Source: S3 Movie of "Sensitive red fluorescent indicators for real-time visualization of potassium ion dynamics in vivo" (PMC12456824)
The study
The authors engineer two red genetically encoded potassium indicators, RGEPO1 (displayed on the outside of the cell membrane) and RGEPO2 (in the cytoplasm), and test them in cell lines, cultured neurons and astrocytes, brain slices and mice.

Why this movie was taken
It tests RGEPO2 in cultured mouse hippocampal neurons that also express the calcium sensor GCaMP6f, while 500 µM glutamate is applied. Left panel, labelled GCaMP6f: green, cytoplasmic, brighter when calcium rises. Right panel, labelled RGEPO2: red, cytoplasmic, brighter when potassium rises and dimmer when it falls. Both panels show the same field. Wide-field microscope, 20–25 °C; the two channels were acquired separately to limit blue-light effects on the red sensor. The printed clock runs from 0 to 1119 s over 374 frames, about 3 s apart. Scale bar 20 µm. The time of glutamate addition, and whether it is washed out, are not stated for this movie or marked in the two frames seen.

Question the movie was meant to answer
Do the calcium and potassium signals inside these neurons change when glutamate is applied, and if so how, when and in which cells?

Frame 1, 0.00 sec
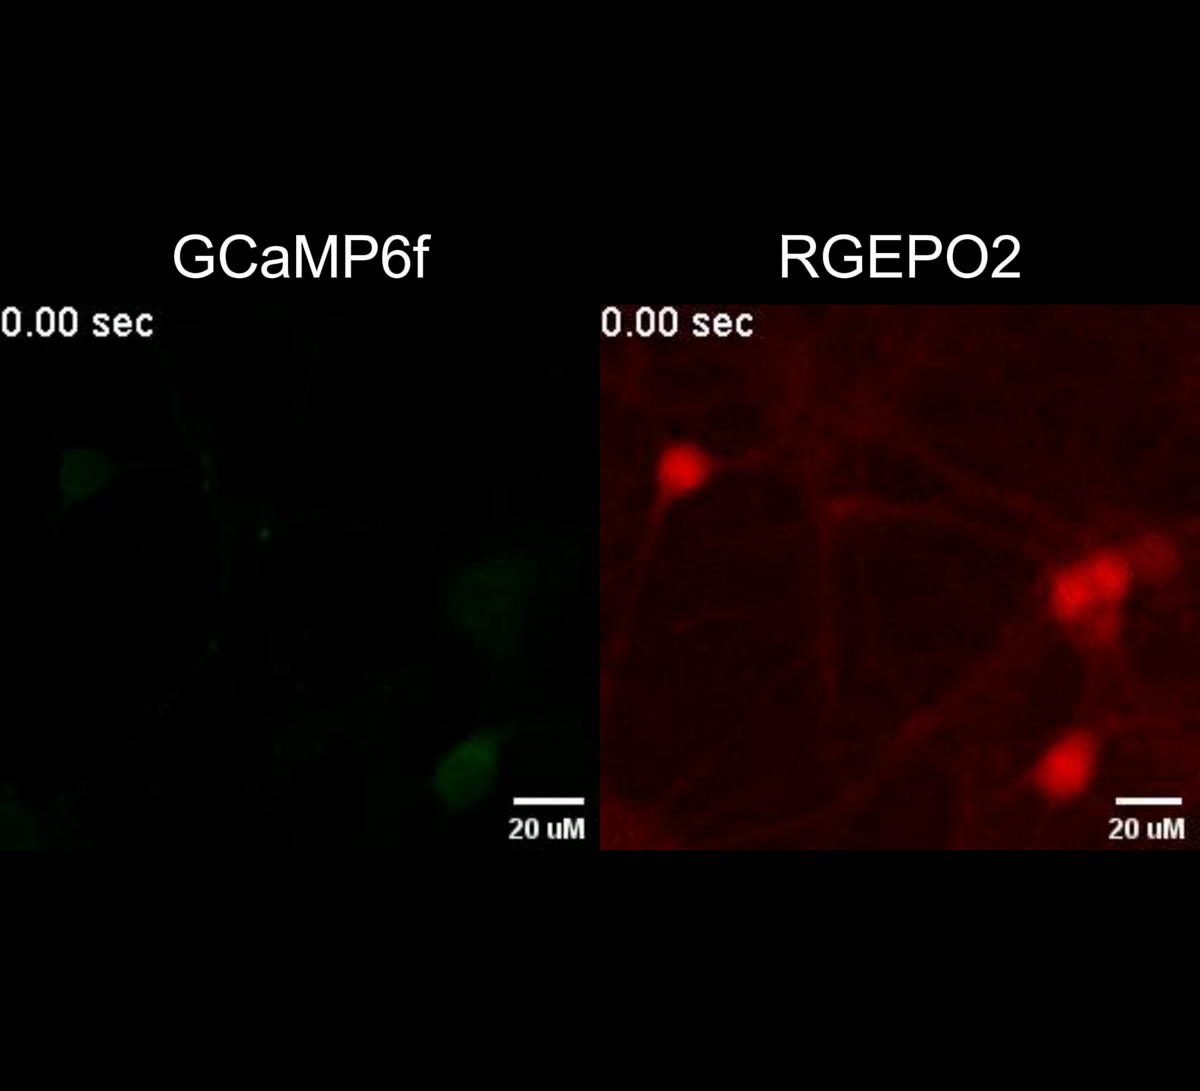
These hippocampal neurons appear to be at rest, with low cytosolic calcium and high internal potassium. GCaMP6f is faint in the isolated neuron, in the clustered cell bodies and in the neuron below them, with only a few brighter specks along thin neurites, which could be local calcium or simply sensor accumulation. RGEPO2 fills the same somata and their tapering dendrites strongly, and a dimmer mesh of processes links the cells. Because brightness also depends on expression and cell thickness, neither signal gives an absolute concentration; each cell's later change is what counts.

In neurons generally, the Na⁺/K⁺-ATPase keeps potassium well above 100 mM inside and only a few millimolar outside, while pumps and exchangers hold calcium near 100 nM. Glutamate opens AMPA and NMDA receptors, letting sodium and calcium in; depolarization recruits voltage-gated calcium channels and drives potassium out through the receptors and potassium channels. At 500 µM, sustained exposure can be excitotoxic.

The experiment therefore asks whether GCaMP6f rises as RGEPO2 falls, in which cells, and whether the pumps restore either ion. The smooth, compact somata and continuous dendrites show no obvious swelling or beading, so this probably precedes glutamate, though the addition is unmarked.

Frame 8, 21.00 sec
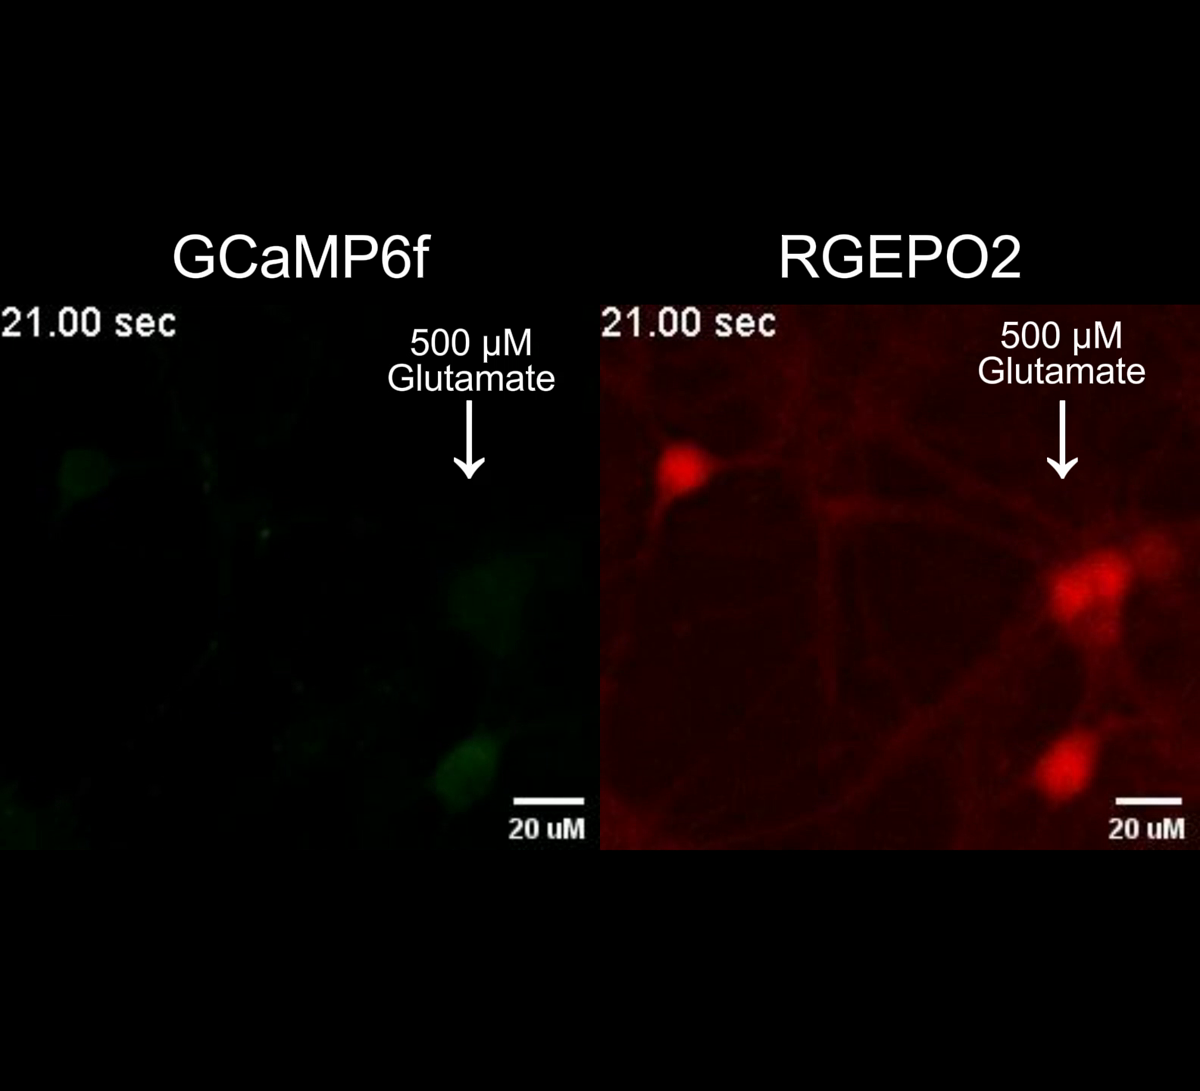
The neurons hold their resting ion balance up to the moment glutamate is marked at 21 s, and they have not yet visibly responded. GCaMP6f stays faint in every soma and RGEPO2 stays strong, with no steady trend in either. This confirms the earlier guess that the opening frame was pre-stimulus, and the addition is now marked.

Calcium clearance and the Na⁺/K⁺-ATPase are probably matching the resting leaks, with little synchronous firing in the network. Single spikes could still be missed, because GCaMP6f signals from them usually fade within about a second and sampling is every 3 s. The neurite specks keep their places throughout, which favours accumulated sensor or autofluorescence over brief local calcium events.

The lack of response in this frame does not mean the cells are insensitive: receptors open within milliseconds, but glutamate may not yet have mixed through the dish. The stable RGEPO2 signal also argues against rapid bleaching, giving a usable baseline for any later potassium loss.

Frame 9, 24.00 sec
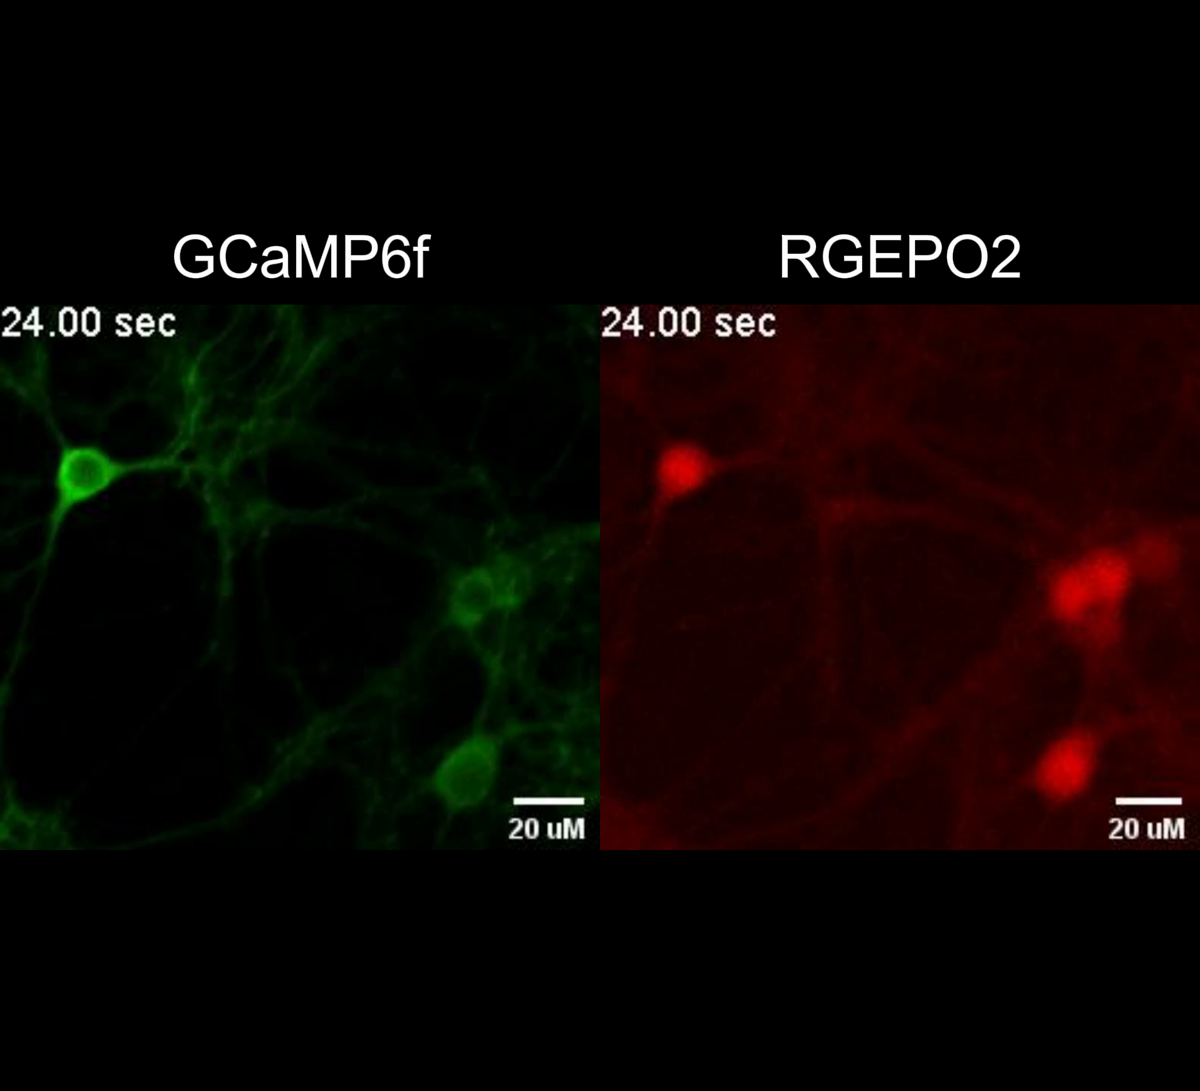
Calcium floods the neurons within one 3 s frame of the glutamate mark, so the drug has reached them and their receptors work. GCaMP6f jumps in the isolated neuron, the clustered somata and the neuron below, and along neurites that were almost invisible. This breadth fits bath glutamate opening AMPA and NMDA receptors across the dendrites, with depolarization probably recruiting voltage-gated calcium channels; spread from a single site would be too fast to resolve here. The isolated neuron brightens most, about eightfold, as a rim around a dimmer centre, consistent with GCaMP6f being largely excluded from the nucleus.

RGEPO2 has not moved yet: somata and fine processes alike stay at their resting brightness, so no potassium loss is detectable while calcium is already rising. A lag is expected: a little calcium greatly raises a nanomolar pool, whereas much potassium must leave to dent one above 100 mM.

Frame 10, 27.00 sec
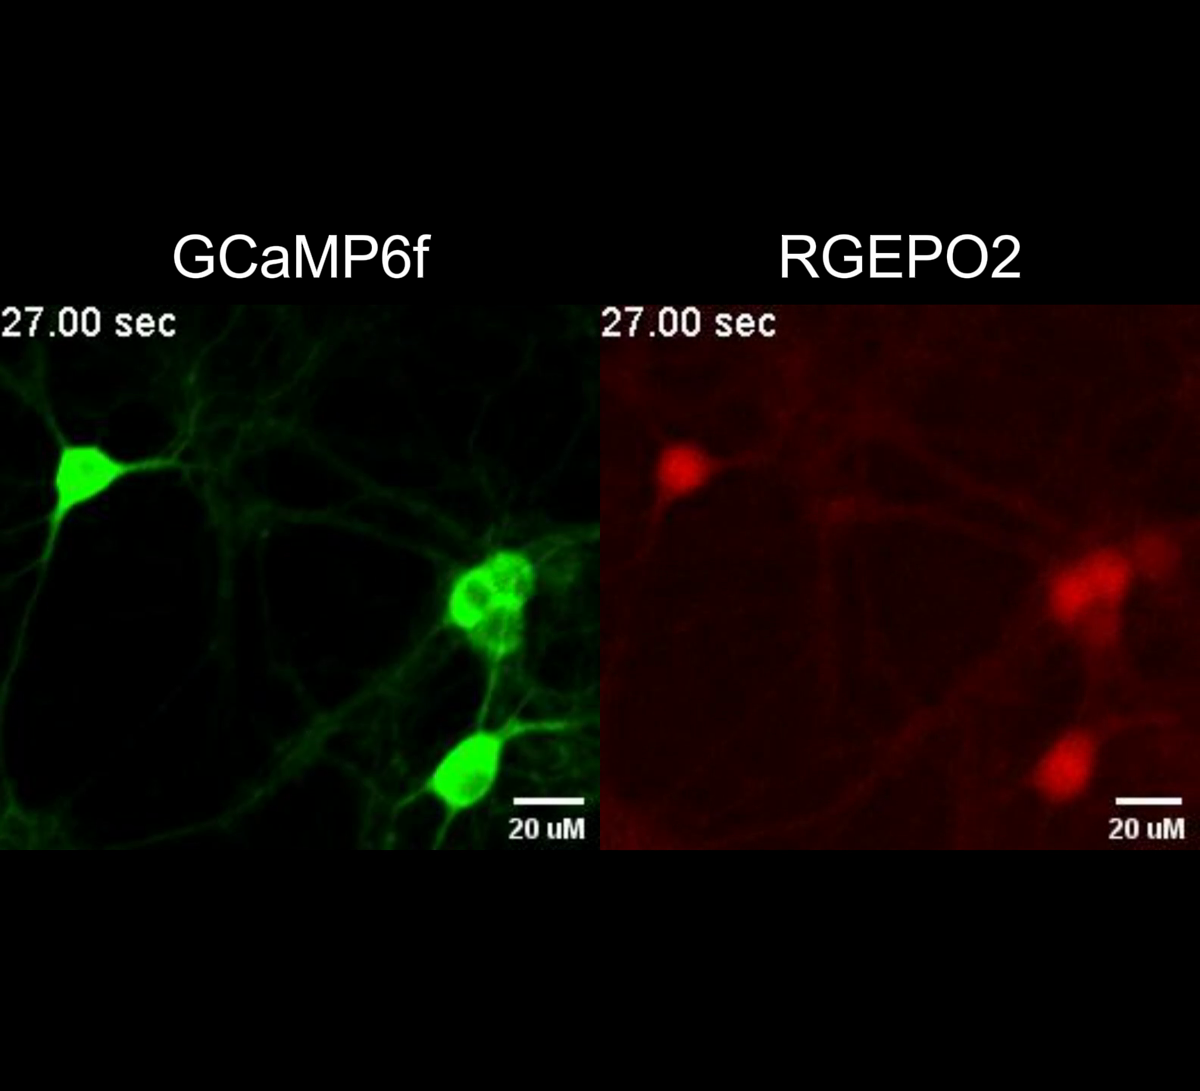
Calcium keeps building in the cell bodies and most neurites, while one tangle of fine processes beside the isolated neuron briefly loses part of its load. GCaMP6f surges in the clustered somata and the neuron below, which catch up with the isolated neuron, so its earlier lead was at least partly timing. Their proximal dendrites and the neurites around them brighten too, but the bundle beside the isolated neuron, vivid at 24 s, drops by more than a third. Thin processes, with much membrane per volume, can fill and clear quickly; a first burst of firing that paused, or AMPA receptor desensitization, could also explain a dip confined to that bundle. Bulky somata probably keep gaining calcium through NMDA receptors and voltage-gated channels, perhaps with release from internal stores. The isolated neuron's nuclear outline fades, but near-saturated signal and out-of-focus light prevent reading this as nuclear calcium.

RGEPO2 dims by roughly 6-10% in every soma, the neuron below included, consistent with potassium beginning to leave as the cells depolarize. Glutamate-driven acidification could also dim a red sensor, so a sustained fall is needed.

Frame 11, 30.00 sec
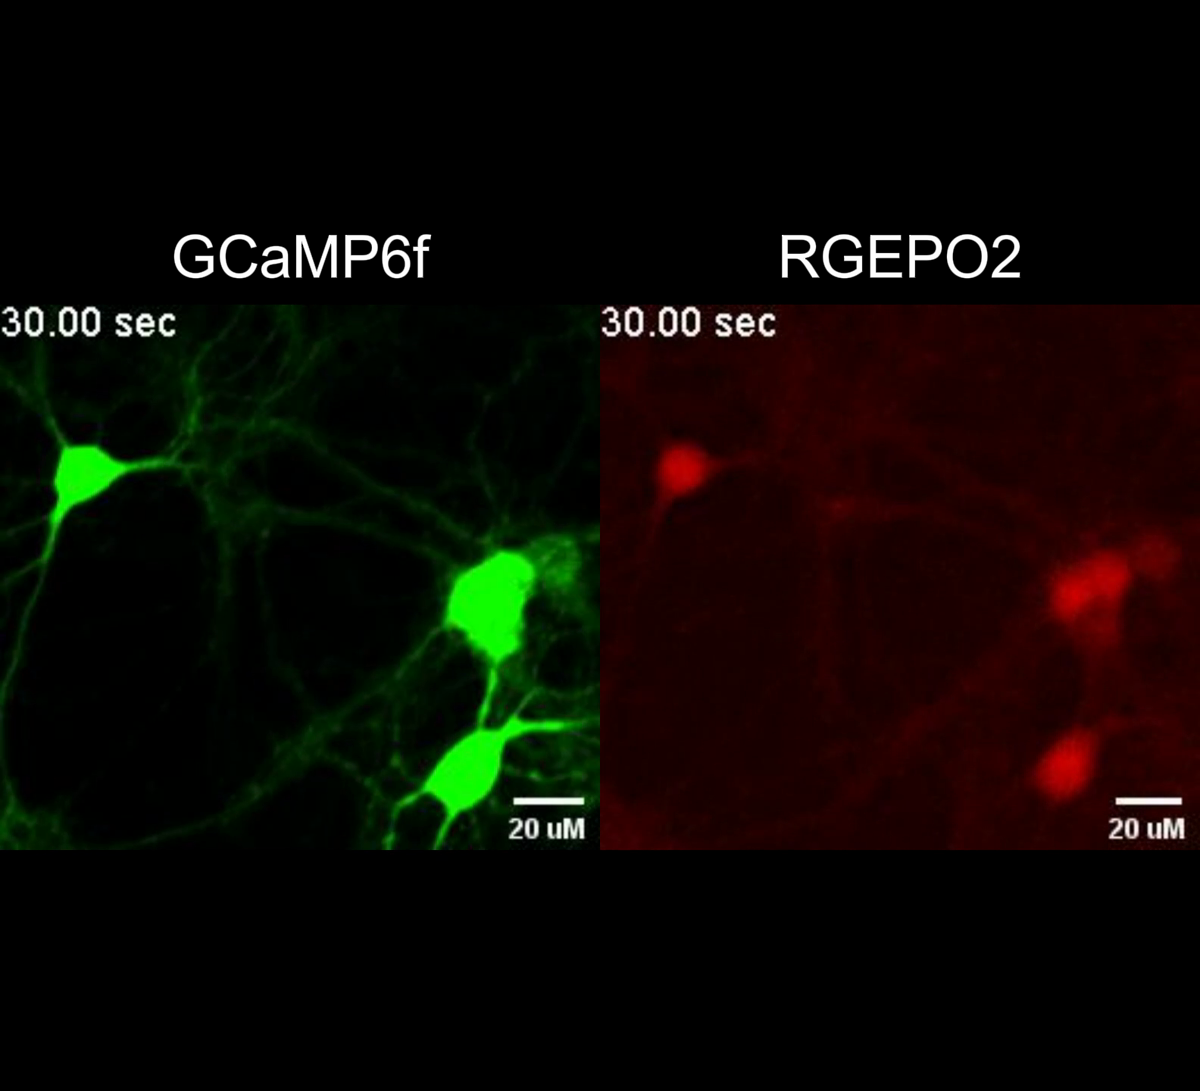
Calcium entry still outpaces clearance: the clustered somata have merged into one saturated GCaMP6f mass, and the neuron below has lost its dimmer nuclear region. Saturation now hides their peaks and any difference between nucleus and cytoplasm. Their proximal dendrites brighten strongly, including the process joining the two groups, and a paler soma beside the cluster doubles in signal. That cell may respond later, express less sensor or lie out of focus.

Fine neurites brighten across the field, and the bundle near the isolated neuron regains most of what it lost at 27 s, which does not support lasting desensitization or failed firing there. Continued NMDA receptor current, renewed depolarization through voltage-gated channels, and glutamate released by neighbours could all contribute.

RGEPO2 changes far less: the somata keep about nine tenths of their starting signal, with only slight further dimming in the cluster and mesh. Potassium loss is therefore probably small so far compared with the large internal pool, and remains unproven.

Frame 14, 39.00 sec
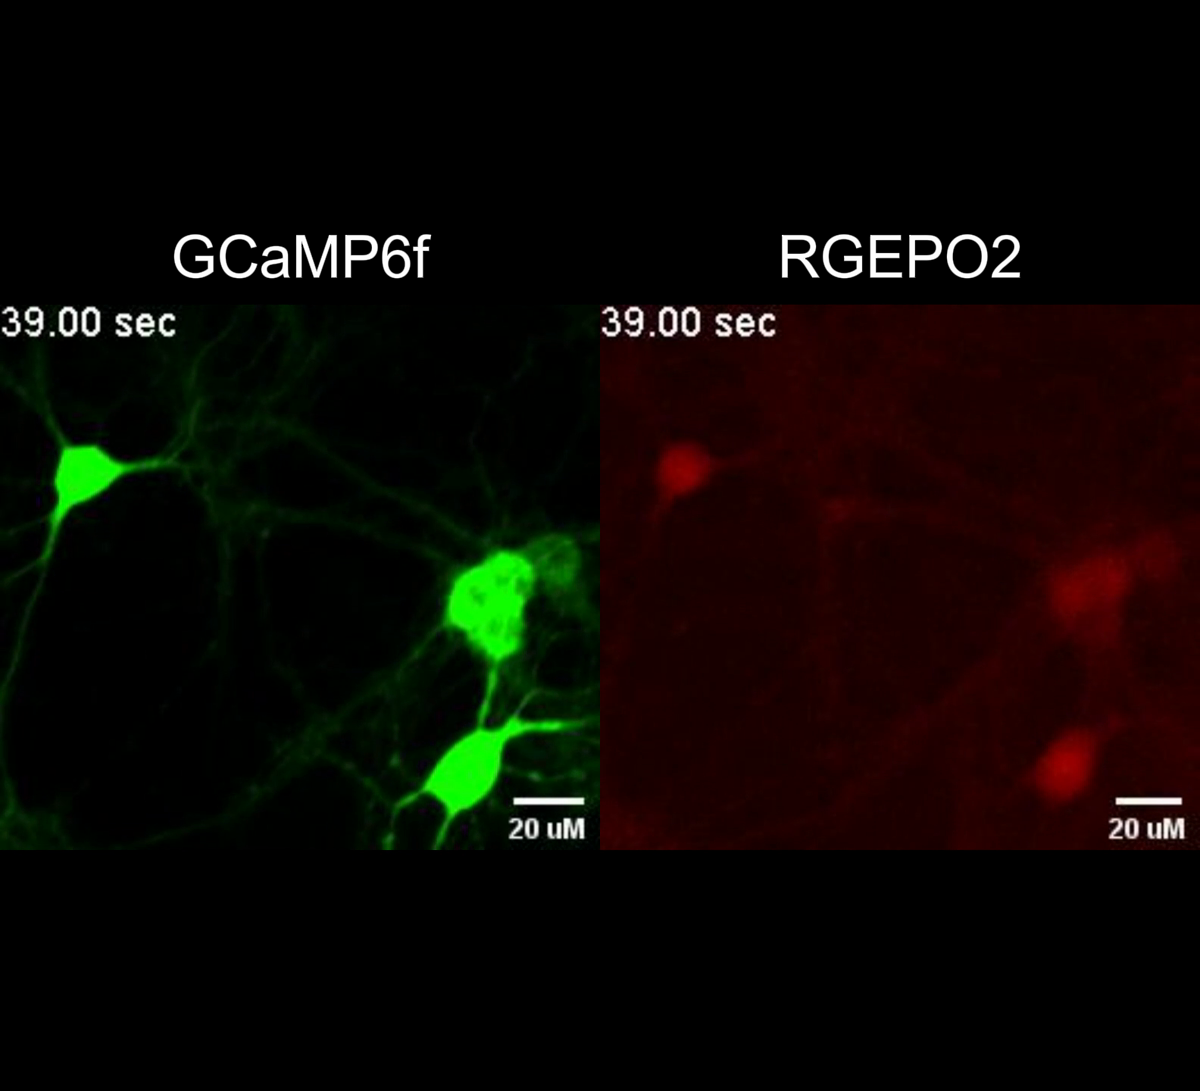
Potassium now appears to be leaving the neurons, unequally and more slowly than calcium entered. RGEPO2 falls frame after frame: by 39 s the main clustered somata are down to about half their starting signal, the isolated neuron to about 60% and the neuron below to about 70%. This sustained fall strengthens the tentative signs noted earlier. The steady baseline and unequal decline argue against simple bleaching. Depolarization probably drives potassium out through glutamate receptors and voltage- and calcium-activated channels faster than the Na⁺/K⁺-ATPase can return it.

In the cluster, calcium also begins to ease: from 36 s GCaMP6f drops below saturation, exposing darker patches, perhaps nuclei or organelles. Extrusion and mitochondrial uptake may be gaining on entry. The other two somata remain saturated, so their calcium trend is hidden, while many fine neurites dim modestly.

Because both sensors dim in the cluster, acidification or dilution by swelling could contribute, although no clear enlargement is visible.

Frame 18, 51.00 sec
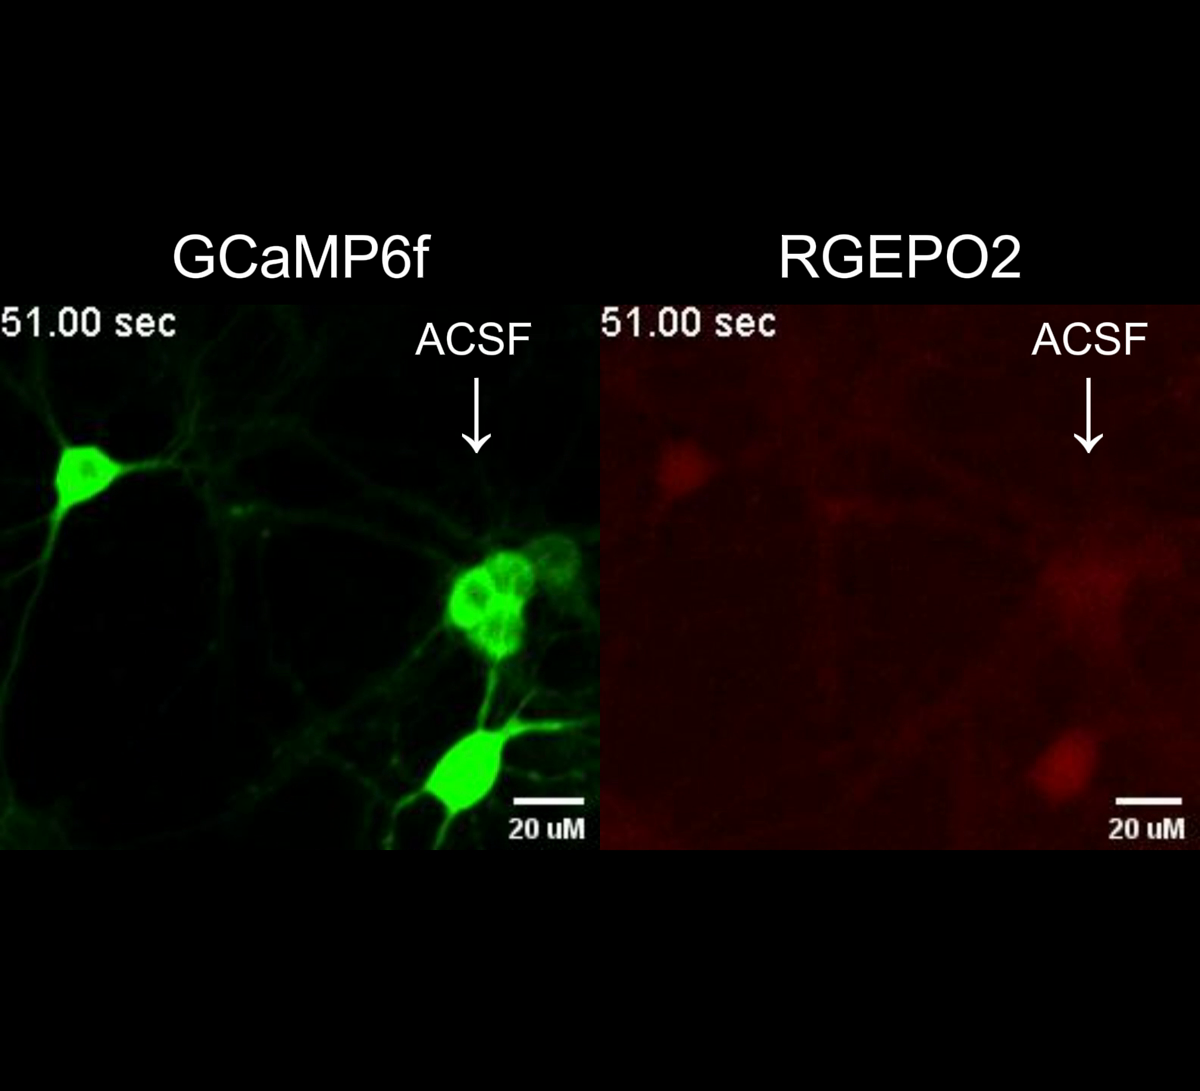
The neurons keep losing potassium while their calcium load starts to ease, all before ACSF is marked at 51 s, after about 30 s of glutamate. RGEPO2 is down to about 30% of its start in the isolated neuron and the two main cluster somata and to about 45% in the neuron below. The cluster's loss is already slowing after about 45 s, whereas the neuron below falls on steadily. Net efflux therefore still exceeds pump return, but the cluster may be running short of driving force or its sensor nearing its floor.

GCaMP6f declines in the cluster, which resolves into separate somata with dark, probably nuclear, centres, and the isolated neuron leaves saturation from about 45 s. Most fine neurites fade too, though one branch point near the isolated neuron gains a local bright spot from about 45 s; the neuron below remains saturated. Because this easing precedes the ACSF mark, washout did not start it; partial receptor or channel inactivation, extrusion and mitochondrial uptake probably did.

Acidification could dim both sensors, so recovery in ACSF will be informative: calcium should clear first, with potassium returning more slowly through the Na⁺/K⁺-ATPase.

